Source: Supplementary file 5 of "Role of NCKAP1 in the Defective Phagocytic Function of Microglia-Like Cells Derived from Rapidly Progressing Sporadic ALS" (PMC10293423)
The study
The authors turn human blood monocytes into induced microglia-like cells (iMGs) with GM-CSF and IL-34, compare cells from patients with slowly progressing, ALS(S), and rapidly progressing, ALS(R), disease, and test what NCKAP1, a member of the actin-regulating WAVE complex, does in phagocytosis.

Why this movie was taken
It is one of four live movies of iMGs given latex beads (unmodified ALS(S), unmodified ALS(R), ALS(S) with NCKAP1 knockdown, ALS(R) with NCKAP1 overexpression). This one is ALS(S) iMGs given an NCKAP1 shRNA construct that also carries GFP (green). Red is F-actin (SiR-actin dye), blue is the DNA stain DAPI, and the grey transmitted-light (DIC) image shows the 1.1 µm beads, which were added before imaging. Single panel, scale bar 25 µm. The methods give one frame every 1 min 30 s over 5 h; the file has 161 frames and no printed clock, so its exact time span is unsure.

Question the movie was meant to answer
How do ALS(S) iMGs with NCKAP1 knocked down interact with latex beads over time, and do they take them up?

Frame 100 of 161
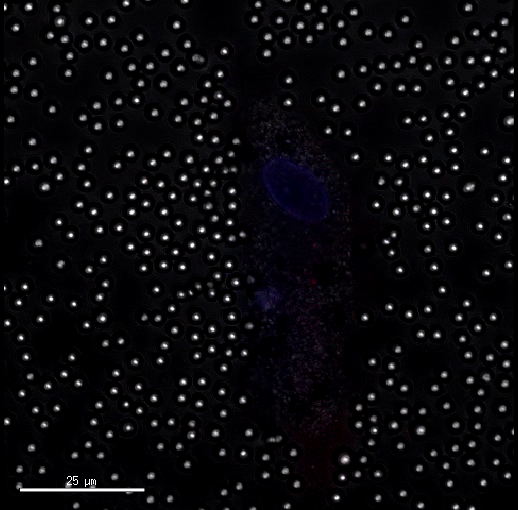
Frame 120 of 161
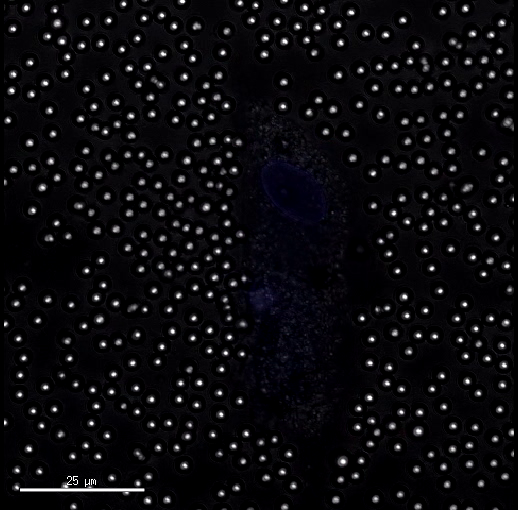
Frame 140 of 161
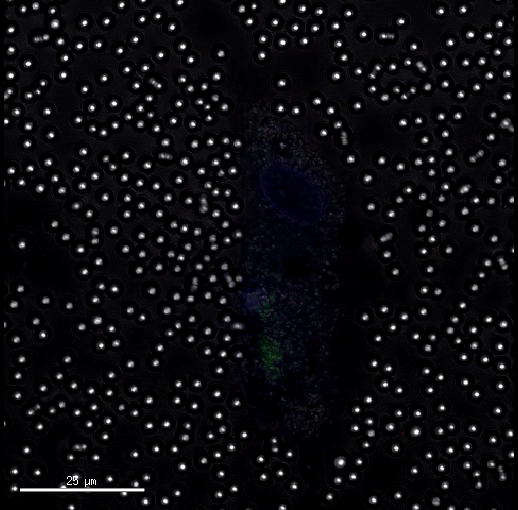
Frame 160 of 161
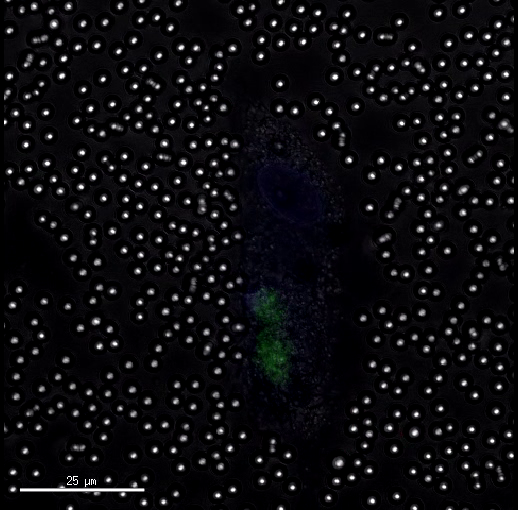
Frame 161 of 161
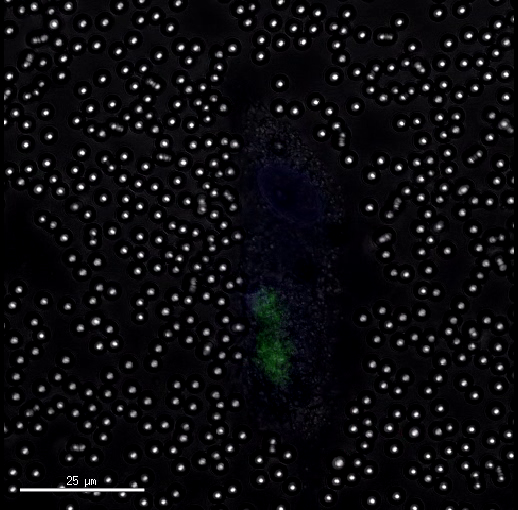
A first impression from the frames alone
GFP-channel signal returns in a dying remnant as two growing patches that do not repeat the original distribution. The GFP channel starts bright and granular across most of the lower cell and is nearly gone by frame 10-14. After hours of darkness it reappears about frame 124-129 as one faint patch. A second patch appears beside the small DNA body by about frame 138, and the two widen and merge by the end. The return occupies only a strip on the former cable side, much narrower than the first-frame signal, and grows while SiR-actin and DAPI do not recover. Spread between neighbouring granules could reflect successive loss of lysosomal acidity that unquenches GFP, or spreading autofluorescence of degenerating material. New soluble GFP should not stay so confined.

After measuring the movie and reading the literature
Green glow appears in dead cells' granules
In both filmed microglia-like cells carrying a green-marker construct, the granular zone near the DNA turned greener after the cell collapsed; the cause is untested, but light-driven or post-mortem organelle fluorescence fits somewhat better than new green protein.

The tests that would settle the cause (a GFP-negative dying cell with the green channel recorded, spectra, a pH dye, exposure records) cannot be run on these files. What is seen is a late green rise in 2 of 2 cells carrying a GFP construct; why it happens is inferred.

In the main movie the lower half of the cell starts with bright granular green that halves about every one to one and a half frames and is almost gone by frame 10, as photobleaching would look. The F-actin signal collapses around frames 81-83. From about frame 121-125 green returns beside and below the small DNA body, rising from about 3 to 32 units by frame 161. The right half of the same cell and the nucleus stay flat, so this is not a display change. It stays below the first-frame level of 67.

Three details need changing. Both patches are present by frames 125-131. The outward spread cannot be read as a front: dim pixels cross any threshold later, and at frame 152 the patches jump sideways in one frame. The return misses the original pattern in image coordinates, but the small DNA body slid about 5 um left; with that correction the return lies on or near the old core, though narrower. This is weak: a mirrored control does nearly as well, and aligning by the nucleus gives a poor match.

In the NCKAP1-overexpression movie the cell collapses around frame 98, and its perinuclear granular zone turns greener while the lamella does not. It ends about three times its first-frame green above local grey. But it starts at collapse, without the 60-minute delay, and its nuclear region also gains green as blue fades, which leaves dye photoconversion open there. The two movies without a GFP construct show no green, but seem to lack a recorded green channel (Fig. 5e legend).

I favour, at about 45%, autofluorescence of perinuclear organelles after death or light damage. Its main support is that the signal grew for 37 frames under imaging that had earlier removed the original in a few; this assumes unchanged exposure. Loss of lysosomal acidity revealing GFP is the main rival.

The passages read do not mention the event, and Fig. 5f omits it: its '300 min' panel shows an intact red cell. Death-linked and light-induced green autofluorescence are known in worms, and microglial lysosomes autofluoresce. What is left is a case in two cells and a caution: late green in these two movies should not be read as construct expression.

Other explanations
1. Acid-quenched GFP in lysosomes lights up as pH rises after death: about 27%. For: only the 2 of 2 GFP-construct cells show it; granular; near the old core by DNA-body alignment; file 6 rises directly after collapse. Acid quenching of fluorescent tags in lysosomes is known (PMC3931630). Against: rapid early fade versus sustained growth; 60 min delay in the main movie, whereas pH should equalise sooner (inference); file 6 ends brighter than it began. Untested.
2. DNA-dye photoconversion to a green emitter (reported for Hoechst, PMC6392149 and PMC4246133, search openings only): about 12%. For: hours of UV; in file 6 the nuclear region's green rises from 33 to 51 (f98-161) while its blue falls from 114 to 28, though overlying cytoplasm may explain this; blue haze in the main-movie patch rises slightly. Against: the main movie's nucleus never turns green (2.5-3.5).
3. GFP recovery from a dark or photoswitched state: about 5%. Against: exposure seems to continue, the delay is two hours or more after fading, and only part returns.
4. New GFP synthesis: about 2%. Against: begins after collapse and stays confined.
5. Display, focus or compression artefact creating the whole signal: about 3%. Against: neighbouring regions are flat. Compression does distort edges and timing.
6. Other or unknown, including a body beside the small DNA fragment: remainder.

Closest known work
Nearest: PMC4931842 (opened, passages): in C. elegans, blue and partly green autofluorescence rises around death and can be confused with GFP. Same: death-linked green-channel rise and the GFP pitfall. Differs: worm gut. What is left as new is only the case: two cultured human microglia-like cells, with autofluorescence not proven.
PMC12610399 (opened, passages): blue light makes worm gut granules (lysosome-related) brighten green with local spread, possibly by granule breakdown. Differs: fast flash that then fades.
PMC4510924 (opened, passages): blue light on lipofuscin-loaded human RPE cells permeabilises lysosomes. Differs: no late green growth in the passages read.
PMC10624656 (opened, passages): microglial lysosomes carry lipofuscin-like autofluorescence seen at 488 nm and removable by photobleaching. Differs: brain sections, no recovery.
PMC3931630 (opened, passages): acid quenching and cleavage of fluorescent tags in lysosomes; bears on rival 1.
PMC3265176 (not opened): autofluorescence of phagocytosed material in cultured macrophages and microglia.
PMC6392149 and PMC4246133 (not opened): Hoechst photoconversion.

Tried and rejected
Shared brightness or exposure change: rejected, adjacent regions flat. Travelling front from onset maps: not accepted, threshold bias and the f152 jump confound it. Granule-level identity of old and new signal: not resolved; mirrored control nearly as high (0.77 vs 0.83) and nucleus alignment poor (0.45-0.49). First DNA-body tracker read a larger shift than template tracking, perhaps pulled by the green patch; replaced in a check. Files 3 and 4 as GFP-negative controls: not usable as proof of absence, since no green channel seems to have been recorded. Searches for microglial or macrophage autofluorescence after membrane rupture and for GFP recovery from bleaching in acid lysosomes returned no matching report.

